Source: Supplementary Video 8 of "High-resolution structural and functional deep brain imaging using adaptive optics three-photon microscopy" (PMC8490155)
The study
The authors build a three-photon microscope (1,300 nm excitation) with adaptive optics (AO), in which a deformable mirror corrects optical aberrations, and use it to image neurons and astrocytes deep in the living mouse brain.

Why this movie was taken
It belongs to a set comparing astrocyte calcium recordings without and with AO. A lightly anaesthetised mouse (isoflurane) is imaged through a cranial window over visual cortex. Astrocytes express the calcium sensor GCaMP6f from a viral vector; pseudocolour runs from dark blue (dim) through green and yellow to white (bright). The printed depth, 784 µm, matches the paper's example of a protoplasmic astrocyte in cortex. Single panel; the label at top right changes from "AO off" to "AO on" during the movie. The clock runs from 0 to 361.35 s over 100 frames (about 3.6 s apart if evenly spaced; not stated). No scale bar. AO was measured on a different, nearby astrocyte.

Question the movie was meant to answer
How do the astrocyte's image and its calcium signals compare between AO off and AO on?

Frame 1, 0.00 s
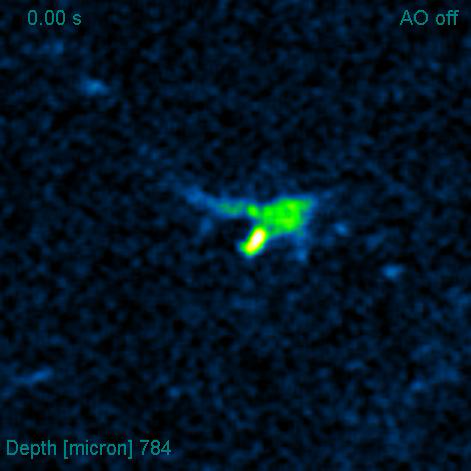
A protoplasmic astrocyte sits 784 µm down in the visual cortex of a living, lightly anaesthetised mouse, probably in the deep layers. Such cells normally send out thick branches that divide into a dense mesh of fine leaflets around synapses, with endfeet on vessels. They fire no action potentials; in other work, transmitters such as noradrenaline act through Gq-coupled receptors and IP3 to release calcium from the ER, producing slow, seconds-long rises in the soma, while smaller, faster events arise locally in processes. Isoflurane is known to dampen this activity. GCaMP6f brightens when it binds calcium, so the movie asks how much of that signalling, and of the cell's structure, becomes readable once tissue aberrations are corrected.

For now, with AO off, the soma and its thickest branches are all that clearly emerge. The soma is moderately bright, one short, stout process beside it is by far the brightest part, and a longer branch fades with distance. That process may hold locally raised calcium, but one frame cannot separate this from more sensor or more cytoplasm in focus. The leaflet mesh is unresolved, and the faint isolated spots could be pieces of this cell's branches or of neighbours crossing the focal plane.

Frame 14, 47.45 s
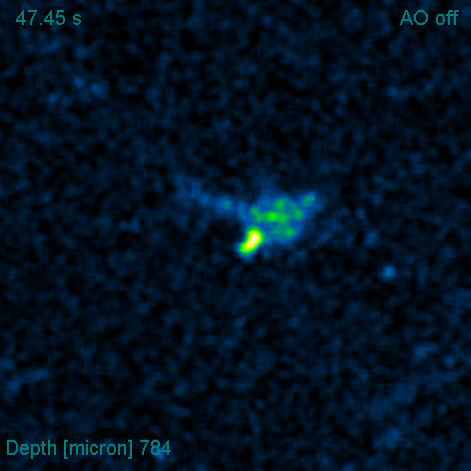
The astrocyte shows no calcium transient over these 47 s; after about 15 s its GCaMP6f signal sags slowly instead. The soma loses roughly a third of its signal by 47 s and the longer branch fades with it, which could be somatic calcium relaxing from a modestly raised level, or a slight change of focus. A brief dip near 7-11 s is different: the soma and the short process beside it dim together and recover by 15 s, as a momentary movement of the tissue would cause. The soma's changing patches are near the noise and should not be read as calcium microdomains.

The short process otherwise stays the brightest part. GCaMP6f releases calcium within about a second, and local astrocyte events typically last seconds, so a single brief transient is now an unlikely explanation. More sensor-filled cytoplasm in focus is probably the simplest one, though sustained raised calcium remains possible. Some faint isolated spots return at the same sites, which suggests real processes near the detection limit. Quiet signalling fits isoflurane, but with AO off small events in fine branches could go unseen.

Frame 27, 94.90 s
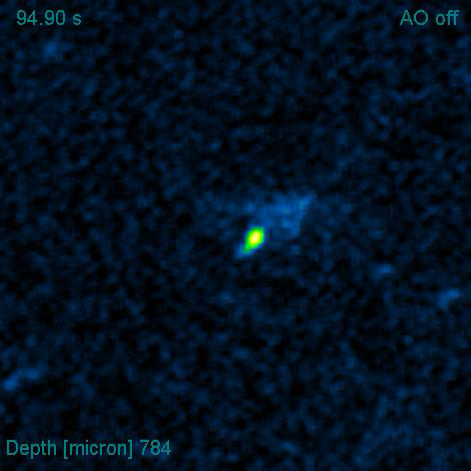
The astrocyte's soma loses nearly half of its remaining GCaMP6f signal over these 47 s. The fall is steepest between about 50 and 62 s, pauses, and resumes from about 80 s; a thin strand along the upper edge lingers until about 91 s, then sinks into a faint haze. The longer branch fades by a similar fraction.

One reading is that soma and branch calcium is relaxing together, as slow somatic signals do over tens of seconds. The other is axial drift, so that the plane now cuts the cell's margin. Most thin processes elsewhere in the field stay visible at the same sites, although one weakens. Thin processes should leave the plane before a thick soma does, so a large drift is unlikely and falling calcium becomes the stronger reading, with slight defocus contributing.

The short process is not fully independent: it dims by about a third while remaining by far the brightest part. Bleaching therefore cannot be excluded from that control alone. Its weaker fall could mean separately controlled calcium, or a calcium-insensitive deposit such as aggregated sensor or autofluorescent lipofuscin that is slightly defocused.

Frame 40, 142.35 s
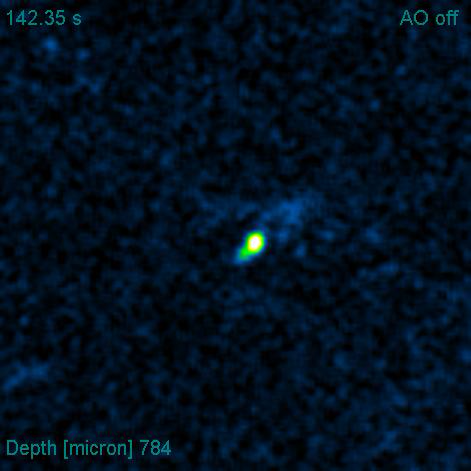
The astrocyte's soma drifts a little lower still. Its GCaMP6f signal loses roughly another third and remains a faint, patchier haze, with no somatic calcium rise in nearly 50 s. A large transient lasting tens of seconds would have been hard to miss, so the cell body is probably near resting calcium. Neighbouring processes mostly remain at their sites, so the plane has probably not moved far, although a small offset may add to the dimness.

The short process goes the other way. It is dim near 102 s and again near 113 s, with a brighter frame between them, then from about 124-128 s holds a core at the display ceiling and a clearer tail. Soma and short process had been falling together; here they part. A local calcium rise could do this, and in other astrocytes processes often signal without the soma. But its outline and position also shift slightly, so motion that brings more of it into focus is at least as likely. A calcium-insensitive deposit could brighten the same way, so that possibility stands.

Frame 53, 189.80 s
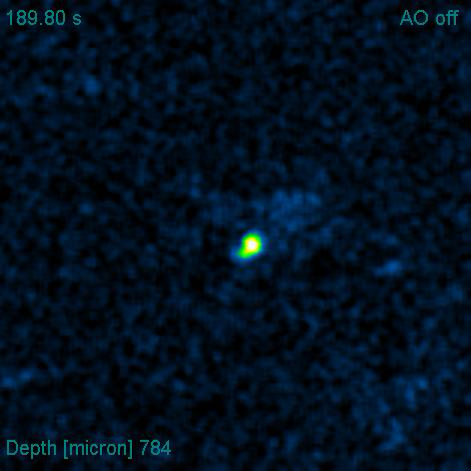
The astrocyte stays quiet at the soma. Its GCaMP6f signal remains a faint, shifting haze, extending the period without a clear somatic calcium rise to about 100 s. That fits isoflurane-dampened signalling, though modest changes in so dim a soma could be missed.

The short process changes without settling into a transient. It lengthens toward the soma near 150 s, and most clearly at 164 s, when a thin bar reaches toward the cell body while its core is weaker; by 171-182 s it is compact with a large bright core. At 186 s a separate small spot appears between it and the soma for one frame, and it ends rounder. Calcium could rise and fall this fast, but brightness and outline change together, which is better explained by a tilted structure moving slightly through focus or shifting during the scan. A stout branch would not remodel and recover within one frame. The bar at 164 s and the spot at 186 s lie on the same path, modestly favouring a thin process between the short process and the soma, without excluding a compact deposit.

A faint process on the far side of the soma recurs near one site, probably a real branch near the plane.

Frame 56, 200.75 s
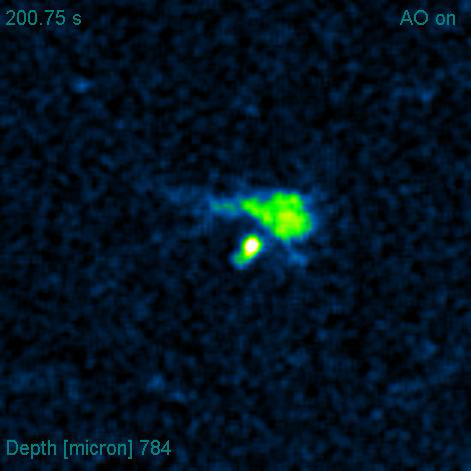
The astrocyte's soma re-emerges before the correction is applied, at the moment the plane itself shifts. Its GCaMP6f signal rises from haze to scattered patches at 193 s and a fuller, uneven body at 197 s, both with AO off. At 193 s, within one frame, a process beyond the soma that had persisted for over three minutes disappears and another, distant from the cell, appears. A thin process does not retract that fast, so the focal plane has probably stepped axially, and this return of the soma cannot be credited to calcium alone.

With AO on at 200.75 s, the soma becomes a filled, well-bounded body tapering into its main branch, with a fine process below it. Three-photon signal scales with the cube of focal intensity, so a tighter focus can raise it steeply without any calcium change. Yet most other processes in the field do not brighten, and the side branches and leaflet mesh around this cell are still not seen. Correction alone therefore reveals little new arbor at this instant, and the soma's jump probably mixes refocusing, correction and beginning calcium release.

The short process hardly changes, but its core is at the display ceiling. A dark gap now separates it from the soma; any connection must lie outside this plane.

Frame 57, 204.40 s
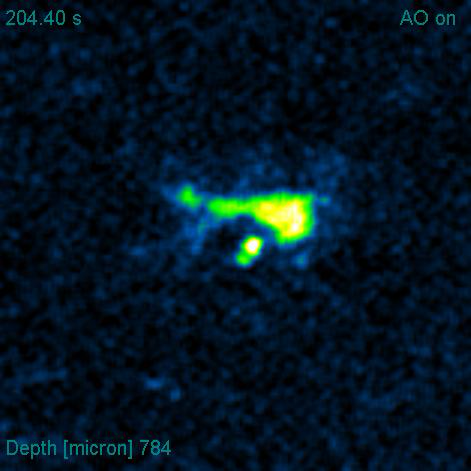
The astrocyte now probably releases calcium in its soma and main branch. Within 3.65 s the GCaMP6f signal climbs by about half again throughout the soma, and the main branch brightens into a continuous thick process with a bright segment beyond it. AO is on in both frames, although in a companion recording (Supplementary Video 9) some structures needed a second frame to reach full brightness after the switch, so residual settling could add to this step. It cannot easily be all of it: other processes in the field do not brighten together, and the plane has not visibly shifted again. IP3-driven ER release fits a rise this fast and this extensive.

The order points outward. The soma and near branch are already close to a bright filled state, whereas a fine side branch and a faint halo of probable leaflets around the cell are only starting to emerge. Calcium release that begins near the soma and spreads into the arbor would look like this.

The short process keeps a clipped core while its tail brightens slightly, so it cannot show whether it shares the rise.

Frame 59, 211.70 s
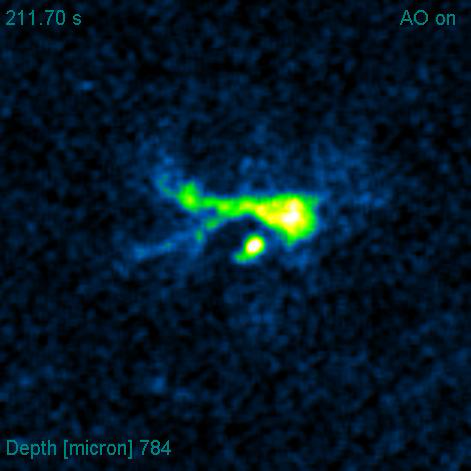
The astrocyte's calcium rise, probably IP3-driven, holds in the soma and spreads outward through the arbor. The soma stays near its peak over these 7 s while the GCaMP6f signal keeps climbing farther out: the main branch peaks near 208 s, its distal segment is still rising at 212 s, and the diffuse mesh around the cell passes half of its rise at about 208 s, some 4-8 s after the soma. The correction has been on throughout and other processes in the field stay steady, so a delayed, centrifugal rise is better explained by calcium than by AO or refocusing. In awake hippocampus astrocyte signals more often travel the other way, from fine processes to soma (PMC11089000).

The main branch joins the bright segment beyond it, showing that both belong to one process, and a fine twig emerges past that segment. The side branch, a faint stub at 204 s, is traceable much farther by 208 s. A branch would not grow this fast; GCaMP6f is revealing existing cytoplasm as calcium reaches it. The mesh surrounds most of the cell, as the leaflets of one protoplasmic astrocyte should.

The short process keeps its clipped core and remains uninformative about calcium.

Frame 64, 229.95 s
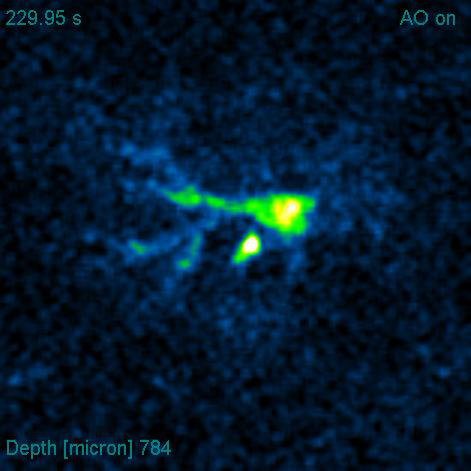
The astrocyte's calcium rise has reached its outermost mesh just as the soma begins to clear. The soma holds its strong GCaMP6f signal until about 219 s, then contracts unevenly, and by 230 s the main branch is thinner and dimmer. The diffuse mesh is still filling in until about 215 s and at its outer edge remains high at 230 s, so the periphery lags and outlasts the cell body. A somatic plateau of about 15-20 s with a gradual fall fits ER release followed by SERCA reuptake and extrusion, as known from other astrocytes. Other processes in the field do not follow this course, and the short process keeps its clipped core, so a general loss of excitation is unlikely.

The side branch proves to be forked: a second arm shows from 215 s. Both arms fade around 222 s and then return, and at 230 s spots near their ends outshine the dimmer shared base. Together with the lingering mesh, this supports calcium outlasting the proximal decline in the distal arbor, although slight focus changes probably add the frame-to-frame flicker. A small process below the soma is seen most clearly near 222-226 s, as some motion would cause.

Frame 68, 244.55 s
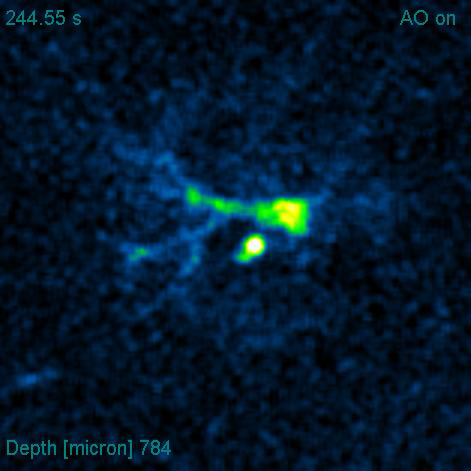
The astrocyte's soma continues its slow, partial decline. Its GCaMP6f signal falls from 230 to 241 s and then levels off; by 245 s it has lost about a third of the plateau, yet the cell body remains far brighter than the faint haze it was before AO. A gradual fall fits calcium being cleared by SERCA and plasma-membrane pumps over tens of seconds, well beyond GCaMP6f's own decay. The soma also loses its tapering far corner by 245 s, so a small focus change may contribute. The short process keeps its clipped core, with only a slight shrinkage at the end.

The diffuse mesh lags behind. Its outer part was strongest around 222-237 s, when the soma was already falling, and is only now starting to fade. That delay mirrors its late arrival and supports calcium, rather than a single change of focus, as the cause of both.

The forked side branch persists, and its shared base now joins the main branch more clearly. The spot on its nearer arm fades and returns between frames, while the farther one stays near one site, perhaps a thicker piece of cytoplasm. No separate distal transient stands out from the flicker; these spots mainly reveal anatomy.

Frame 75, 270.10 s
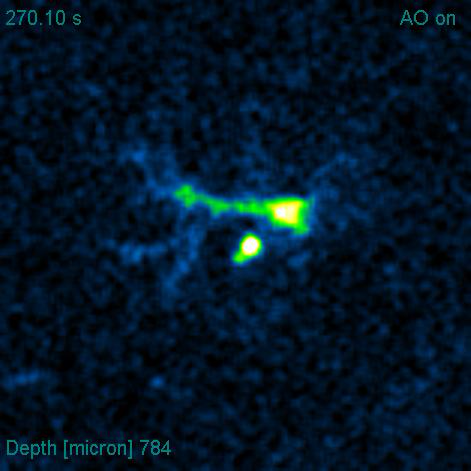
The astrocyte's soma stops declining and settles at an intermediate level, while its outer mesh now clears. The soma's GCaMP6f signal dips slightly around 252 s, stays nearly flat through 266 s and ends with a brighter core at 270 s; that final brightening is one frame, so it is not yet a second transient. The diffuse mesh, which had lagged, loses roughly a third more over the same period and retreats toward the cell. Calcium is therefore probably still relaxing in the fine arbor after the soma has levelled off. What remains in the soma could be sensor-filled cytoplasm made visible by correction and better focus, or incompletely cleared calcium. The short process keeps its clipped core, and other processes in the field do not fade, so excitation is probably stable.

The main branch thins at 252 s and is continuous again by 266 s. In the forked side branch, the farther arm's spot fades after 248 s, whereas the nearer arm is traceable over a longer stretch by 263-266 s. These opposite changes could reflect local calcium, but a slight tilt of the plane is likelier, and they make it less secure that the farther spot marks thicker cytoplasm. A fine process also recurs from the soma's far corner, probably real anatomy.

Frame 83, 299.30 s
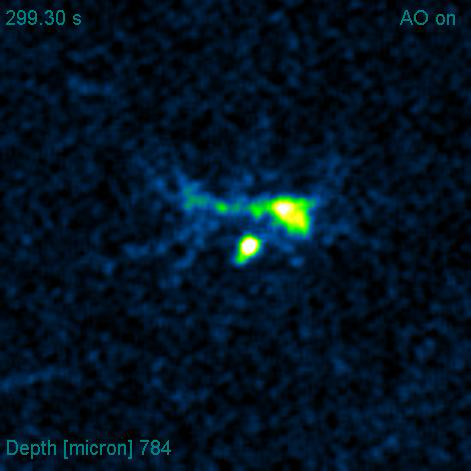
The astrocyte's soma brightens again modestly while its fine arbor sinks to its lowest level since the rise. The brighter somatic core at 270 s is already weaker by 274 s. From 281 s the GCaMP6f signal then strengthens, first in the soma's lower corner, and by 292 s the soma is about a quarter above its level at 277 s before easing slightly. The diffuse mesh meanwhile falls by about half, so this is not a cell-wide rise. Somatic calcium may have climbed on its own, since soma and processes can be regulated separately, but the soma also changes outline, so a slightly better-centred focus would do the same.

The distal segment of the main branch fluctuates and looks beaded and thin by 299 s. The forked side branch follows a similar course: its arms are clear at 285-288 s, then break into faint pieces. With the mesh fading around them, falling calcium probably lowers these processes, and slight focus changes break them up; they have probably not retracted. The short process keeps its bright core, which argues against a general loss of excitation, although its saturation limits that control.

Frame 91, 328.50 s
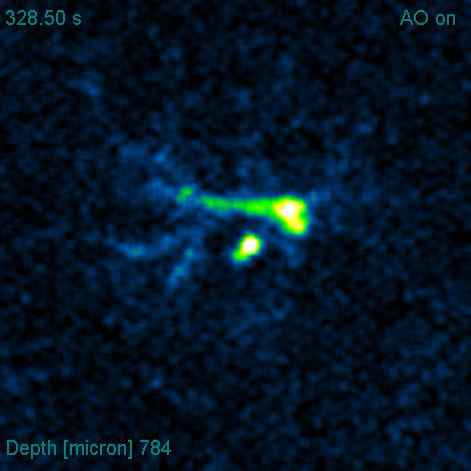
The astrocyte's arbor brightens again, probably in a second, weaker calcium rise. The diffuse mesh around the cell, at its lowest until about 303 s, roughly doubles from 307 s and stays up through 328 s, at about half its earlier peak and on most sides of the cell. The forked side branch strengthens over the same seconds, and the soma, already raised, peaks near 318 s before dropping at 325 s and partly recovering. Regions far from the cell do not brighten, so excitation did not simply increase. A slow release event from the ER fits this shared, tens-of-seconds course. A focus change could favour some branches but should not raise the mesh on most sides at once, so calcium is likelier, with moderate confidence because the change is small.

The branches return in the same places, so their earlier fading was not retraction. At 314 s both arms of the side branch can be followed to a short stub on the main branch, placing the fork firmly within this cell's arbor. The arms then blur and sharpen again by 328 s, and the main branch's middle is weak at 325 s and continuous again at 328 s; such piecemeal flicker is better explained by slight focus shifts. The short process holds its clipped core.

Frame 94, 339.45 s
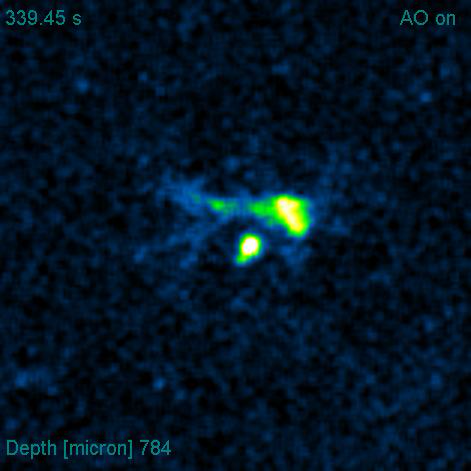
The astrocyte's second, weaker rise is ending in the fine arbor. The diffuse GCaMP6f signal around the cell, still raised at 332 s, falls by nearly half by 339 s, and the forked side branch and the far end of the main branch dim with it. The soma weakens at 336 s and recovers by 339 s within its recent range. Calcium clearing from the thin processes, where pump-bearing membrane is large relative to volume, would explain why they fade while the soma does not; a slight focus change could add to it. The soma's brightest point moves between its upper and lower parts, but such flicker does not mark a calcium wave within the cell body.

In the forked side branch, the signal seems to move inward: the arms are clearest at 328 s, the shared base emerges toward the main branch at 332-336 s, and all of it is a faint haze by 339 s. Calcium events in other astrocytes can travel from processes to the soma (PMC11089000), but here the base stays dim and no somatic rise follows. A tilted branch crossing the focal plane is likelier. The short process's steady core gives no sign of a large excitation loss.

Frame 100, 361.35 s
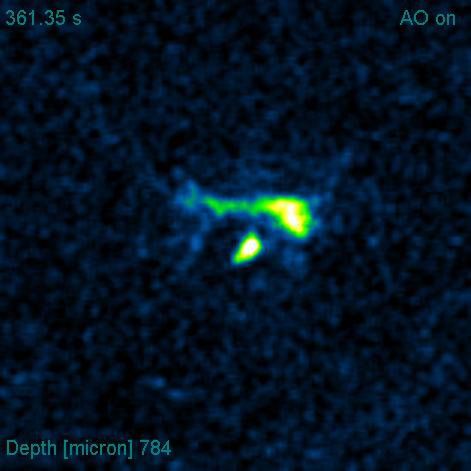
The astrocyte ends with a bright soma and a quiet arbor. The soma's GCaMP6f signal drifts up slightly over these 22 s, staying about a quarter above its low near 252-277 s, while the diffuse mesh falls back to about a quarter of its early peak. The compartments have therefore parted: the fine processes have relaxed, and the soma has not. Somatic calcium may remain raised, or the soma may simply sit better in focus.

The main branch nearly breaks next to the soma at 343 s and is whole again by 347 s, too local and brief to suggest calcium clearance. Its far end remains a small tuft, so its fading was not retraction. The side branch shows only in pieces, and a fine process from the soma's far corner reappears, both consistent with slight focus shifts. The short process ends with a more elongated core, probably also motion.

Over the whole movie, much of the arbor became readable only as calcium rose after 204 s, not at the correction itself, and a shift of plane at 193 s confounds the comparison further. The rise near 204 s is the one strong calcium event, with a weaker one probable near 307-332 s. The long dim period without AO cannot be taken as proof of calcium silence.

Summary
A protoplasmic astrocyte in deep visual cortex reports calcium through GCaMP6f. In other astrocytes, Gq and IP3 signalling releases calcium from the ER, and pumps clear it over seconds to tens of seconds.

With AO off, the soma and main branch were visible at 0 s. Both faded gradually, mostly between 15 and 95 s, and stayed a faint haze until about 190 s. Falling calcium is the likelier cause, because thin neighbouring processes mostly stayed in view; slight drift may have added to it. At 193 s the plane stepped: within one frame neighbouring processes vanished and appeared, and the soma began returning, before correction.

AO came on by 200.75 s. At 204 s the soma and main branch brightened steeply, and the signal then spread outward through branches and a diffuse mesh over roughly 4-8 s. The soma held to about 219 s and declined to about 252 s; the mesh peaked later and cleared later. The soma then rose by about a quarter from 281 s, and a second, weaker rise of mesh and side branch probably occurred near 307-332 s. By 361 s the mesh had relaxed while the soma stayed raised.

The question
The movie answers both halves poorly. The forked side branch, twigs and mesh are readable with AO on (211.70 s), but they were not visible in the first corrected frame (200.75 s) and emerged as calcium rose. Most other processes in the field did not brighten at the switch, whereas in the companion Supplementary Videos 9 and 10 compact bright bodies change about five- and three-fold within about two frames of it. Comparing with 189.80 s exaggerates the benefit, since the plane differed and the cell was dim; 0.00 s is fairer, but its plane also differs. A structural gain from AO is plausible here, not isolated.

For calcium, the strong rise (204 s) closely follows refocusing and correction, and the weaker one also falls under AO. The movie cannot show whether AO revealed signals previously missed; repeated off/on switching at a verified plane would.

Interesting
The rise at 204 s travels outward, from soma to main branch to mesh, and the mesh outlasts the soma. Confidence is moderate to high, because the correction was already on and neighbouring processes stayed steady. In awake hippocampus signals more often travel from processes to soma, and global events vanish under isoflurane (PMC11089000), so a territory-wide event here is notable. It suggests release beginning near the soma, perhaps through IP3R2. Faster imaging with a calcium-insensitive red marker, in wild-type and IP3R2-knockout mice, would test it.

The soma and fine arbor part company late: the mesh falls while the soma rises (292 s), and again at the end. Separate calcium control is possible, but a better-centred soma could mimic it; confidence is low. Volumetric imaging would separate these.

The short process dims with the soma until about 113 s, then stays bright while the soma nearly disappears (189.80 s), and a dark gap separates them with AO on. It could be a branch with independently raised calcium, a neighbour's process, or a calcium-insensitive deposit such as lipofuscin. Similar compact bodies in Supplementary Video 10 stay steady through a strong nearby calcium rise, which modestly favours a deposit. An emission spectrum and z-stack would tell.

